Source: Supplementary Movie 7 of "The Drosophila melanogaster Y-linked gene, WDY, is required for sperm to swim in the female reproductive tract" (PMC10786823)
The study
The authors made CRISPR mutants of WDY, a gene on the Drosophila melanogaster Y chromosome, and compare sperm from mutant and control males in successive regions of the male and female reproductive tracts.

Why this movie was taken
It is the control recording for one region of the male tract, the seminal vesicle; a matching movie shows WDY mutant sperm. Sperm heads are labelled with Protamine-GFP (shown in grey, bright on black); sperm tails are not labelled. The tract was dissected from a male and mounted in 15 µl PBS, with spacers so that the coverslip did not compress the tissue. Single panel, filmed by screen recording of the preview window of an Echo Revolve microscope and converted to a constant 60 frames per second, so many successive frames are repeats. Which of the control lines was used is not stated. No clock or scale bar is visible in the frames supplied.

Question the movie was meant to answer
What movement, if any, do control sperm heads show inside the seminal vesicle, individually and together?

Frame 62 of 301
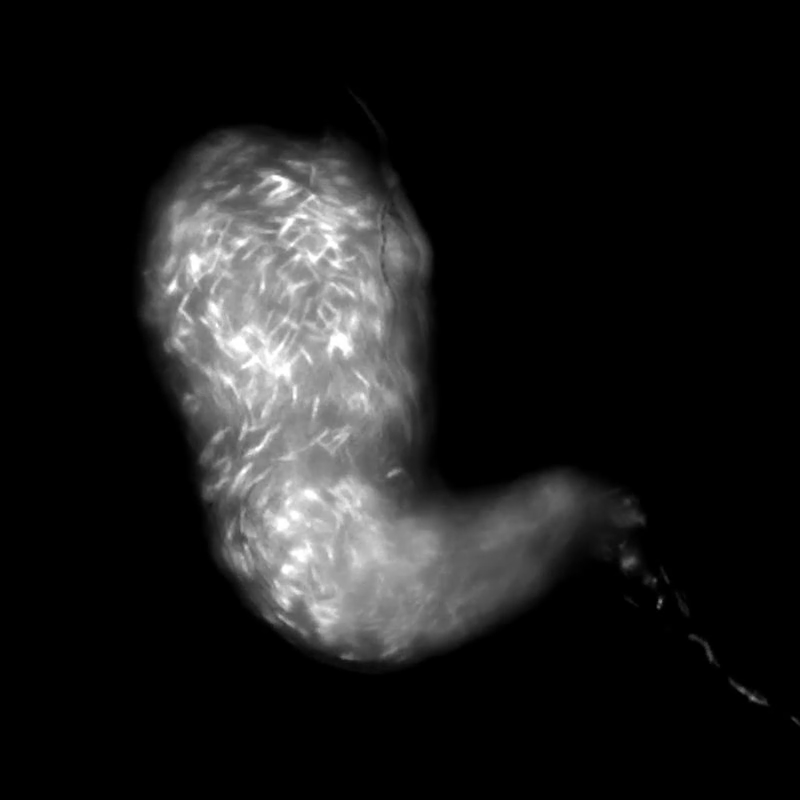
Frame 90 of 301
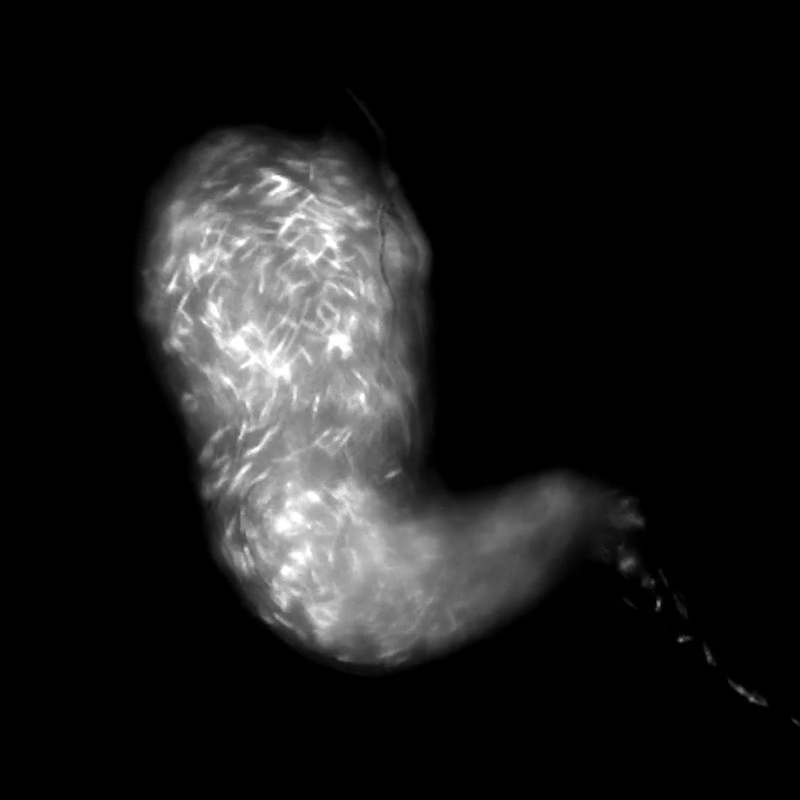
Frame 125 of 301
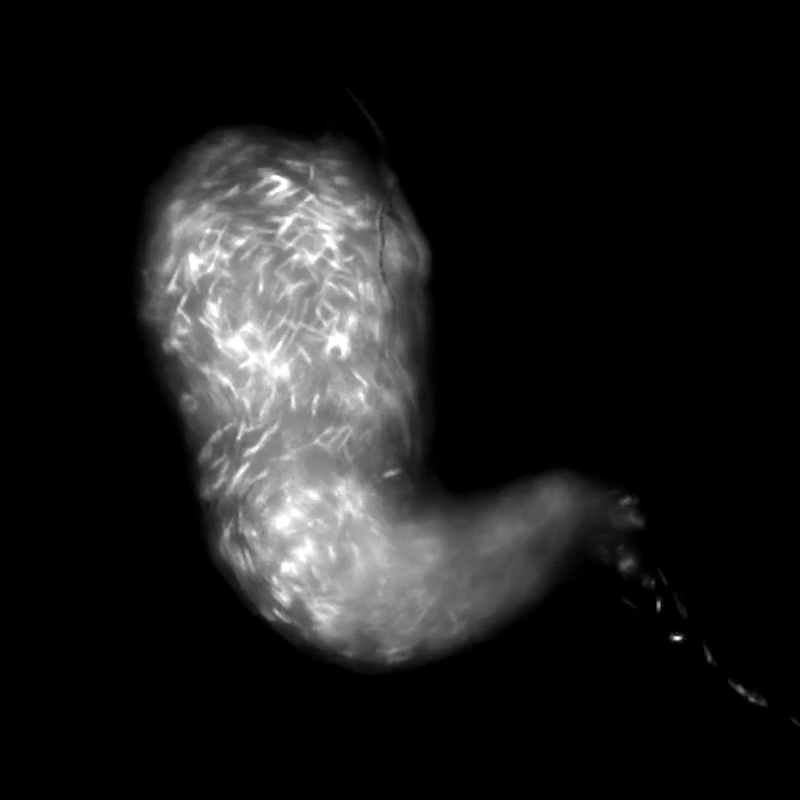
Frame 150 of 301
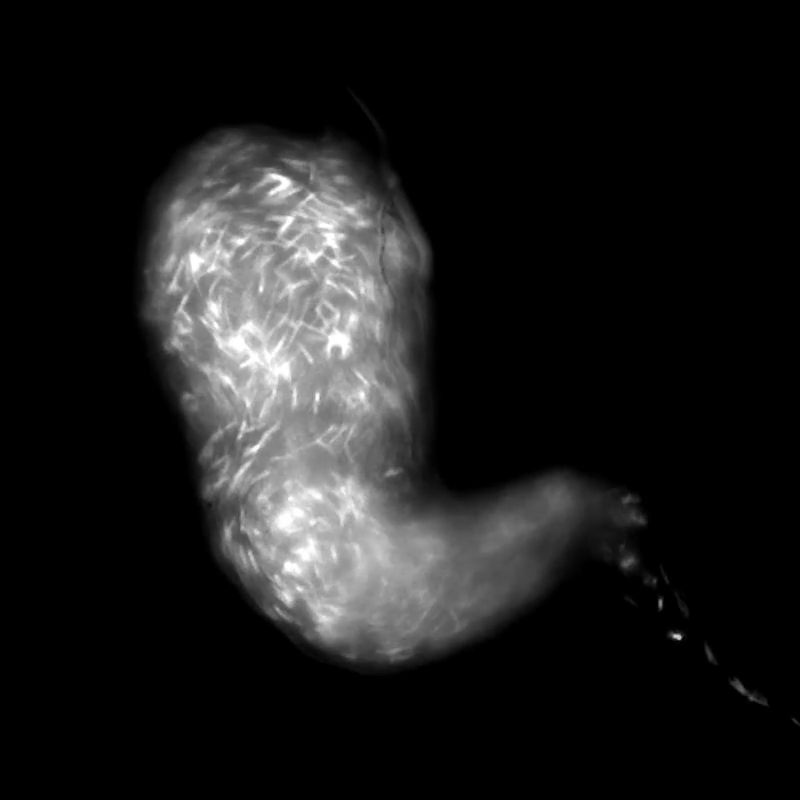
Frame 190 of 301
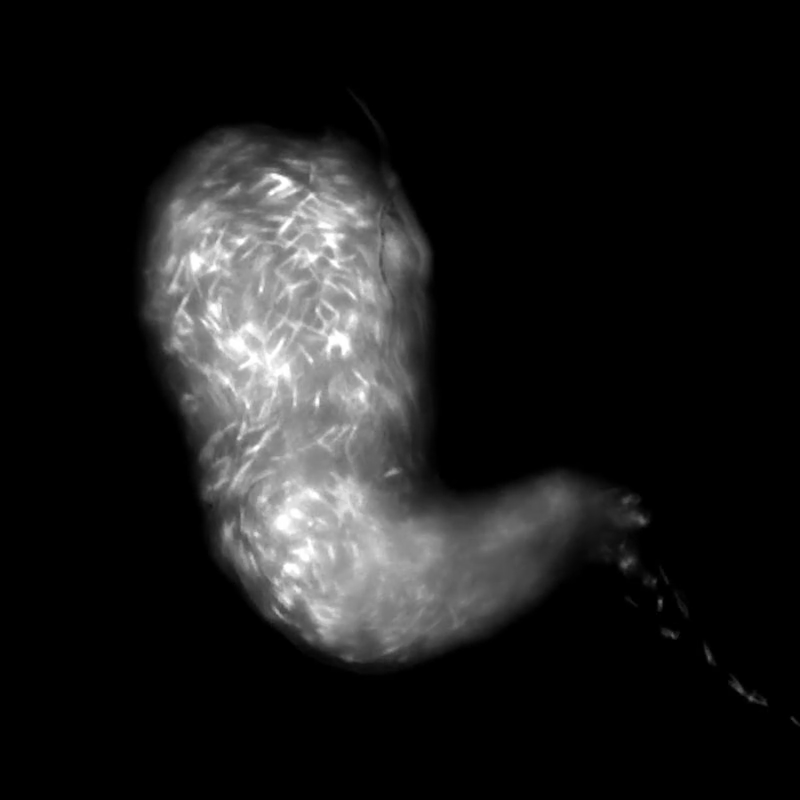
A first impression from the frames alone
One sperm head moves toward the vesicle in two quick steps separated by slow creep, while its strand neighbours stay put. Seen: a profile lengthens and splits around frames 60-70. The freed head creeps between about frames 94 and 190, then advances by roughly half a head length at about frames 190-200 and stops beside the next head. Heads farther along barely move, so bulk flow or duct contraction explains it poorly. Inference: an unseen tail may store bending and release it in a stick-slip way. The biological meaning depends on which duct this is: in the testicular duct the movement would be normal entry, while in the exit duct or in spilled sperm it would be reverse, possibly tail-first, travel. The background does not predict burst-like progress of a single stored sperm.

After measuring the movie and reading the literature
One sperm slides unevenly toward the seminal vesicle
In one recording, one sperm in a thin strand beside a full fly seminal vesicle slid about two head-lengths toward the organ in fast and slow spells; what drives it is untested, and some sperm elsewhere in this study also move unevenly.

What cannot be tested comes first: tails are invisible, no duct wall shows around the strand, and this is one head in one movie. Whether it swims or is pulled, and which duct it lies in, remain inferences.

A seminal vesicle packed with control sperm tapers into a thin strand of separate heads. One head in that strand does travel toward the vesicle. It starts lying over a neighbour, slides off between frames 44 and 69, and covers a little over two head lengths by about frame 202. Its neighbours only rock together by 3-5 pixels. Its motion is uneven: about 51 px/s at first, 5-25 between, and 46 at frames 186-202. The recording refreshes regularly, about 12 times per second, so dropped frames do not make the steps.

Parts of the first description fail. The middle section has two smaller speed bumps. The head does not stop beside the next one; it leaves focus and keeps moving until lost behind that head near frame 234. It also tilts: it is short and saturated during the slow phase and longer during the second burst. Movement along the line of sight looks slow, so some of the stepping is projection, but a 1.8-fold length change is too small for a four- to eightfold speed change.

Both bursts fall while the strand rocks away from the vesicle. Tract contraction may help set the timing, but there are only two cycles and 7.7% of time shifts fit as well.

Is burst-like progress special here? It need not be. Automated tracking found fast and slow spells in 6 of 12 movers in the control testis and 6 of 29 in the control ejaculatory duct, and no movers in the mutant vesicle. On checking, 9 of those 12 hits may include merged or swapped outlines; three look cleaner. Unsteady gliding by a motile sperm is the simplest account, at about 0.65. Stick-slip release from a bent tail is untested; 12 images per second cannot resolve a tail beating at about 12 Hz.

The paper reports that heads generally stop in the vesicle, that control sperm swim beyond it, and that speeds vary. Its counts include vesicles with one or two moving heads; its panel leaves this strand out. In Fig. 1 the rounded end faces the testis, so this is probably the exit side and the travel backward. Tail-first travel is known in the female tract. Only this head's time course and direction are new, and spilled sperm cannot be excluded. The event is genuine, single and fairly ordinary.

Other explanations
1. Apparent steps from tilting in depth at constant true speed. For: the head is short and bright while slow, long while fast; speed against length rho 0.42, p 0.03, successive images not independent. Against: length changes about 1.8-fold (13 to 24 px) while speed changes 4-8-fold. Sole cause 0.15; contributor 0.8.
2. Tract contraction or rocking drives or gates the steps. For: both bursts fall while neighbours move away from the vesicle (single heads r 0.42-0.66; three heads averaged r 0.64); the paper reports organ contractions. Against: the direction is opposite, amplitude about tenfold smaller, only two cycles, and 7.7% of circular time shifts match as well, so it is suggestive only. Driver 0.1; modulator 0.35.
3. Passive pulling of the head by a tail anchored in the vesicle mass. Fits the motion; the needed test, a tail marker, cannot be run; about 0.25.
4. Preview dropouts or splices. Spacing is regular; below 0.03.
5. Bulk flow. Heads a few head-lengths away do not travel; below 0.05.

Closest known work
Nearest: PMC10786823 (opened, source): control sperm mostly still in the vesicle, occasional movers counted, swift beyond it, variable individual speed. Left as new: only the time course and direction of this one strand head.
PMC3098850 (opened, selected passages): Drosophila sperm travel tail-first in the female tract (all but 2 of 222). Same: single-sperm tracking and backward travel. Differs: female tract, labelled tails.
PMC12059139 (opened, selected passages): low-motility dTSSK2 mutants fail to move fully from testis into vesicle; transport, not single-sperm stepping.
PMC5765343 (abstract opening only): motion parameters of sheepish sperm around storage. PMC9915733 (not opened): preprint of the source.
Searches for intermittent or retrograde single-sperm motion in the male fly tract found nothing closer.

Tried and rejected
Repeated or dropped preview frames as the source of the steps: rejected. Whole-field drift: vesicle registration within about 0.3-0.4 px. Pure foreshortening: insufficient by size, though saturation and thresholding make lengths approximate. Contraction phase-lock: suggestive only. A duct wall around the strand at high gain: not decidable, background is clipped to 0. My own comparison of uneven movers was weakened by the check in a check and is now stated as 3 cleaner tracks. Registration of the neighbour window before frame 69 was contaminated by the departing head, so centroids of separate heads were used too. Gap centroids before frame 69 are cut off by the mask, so the leading edge was used; after about frame 237 the gap tracker returns only noise.

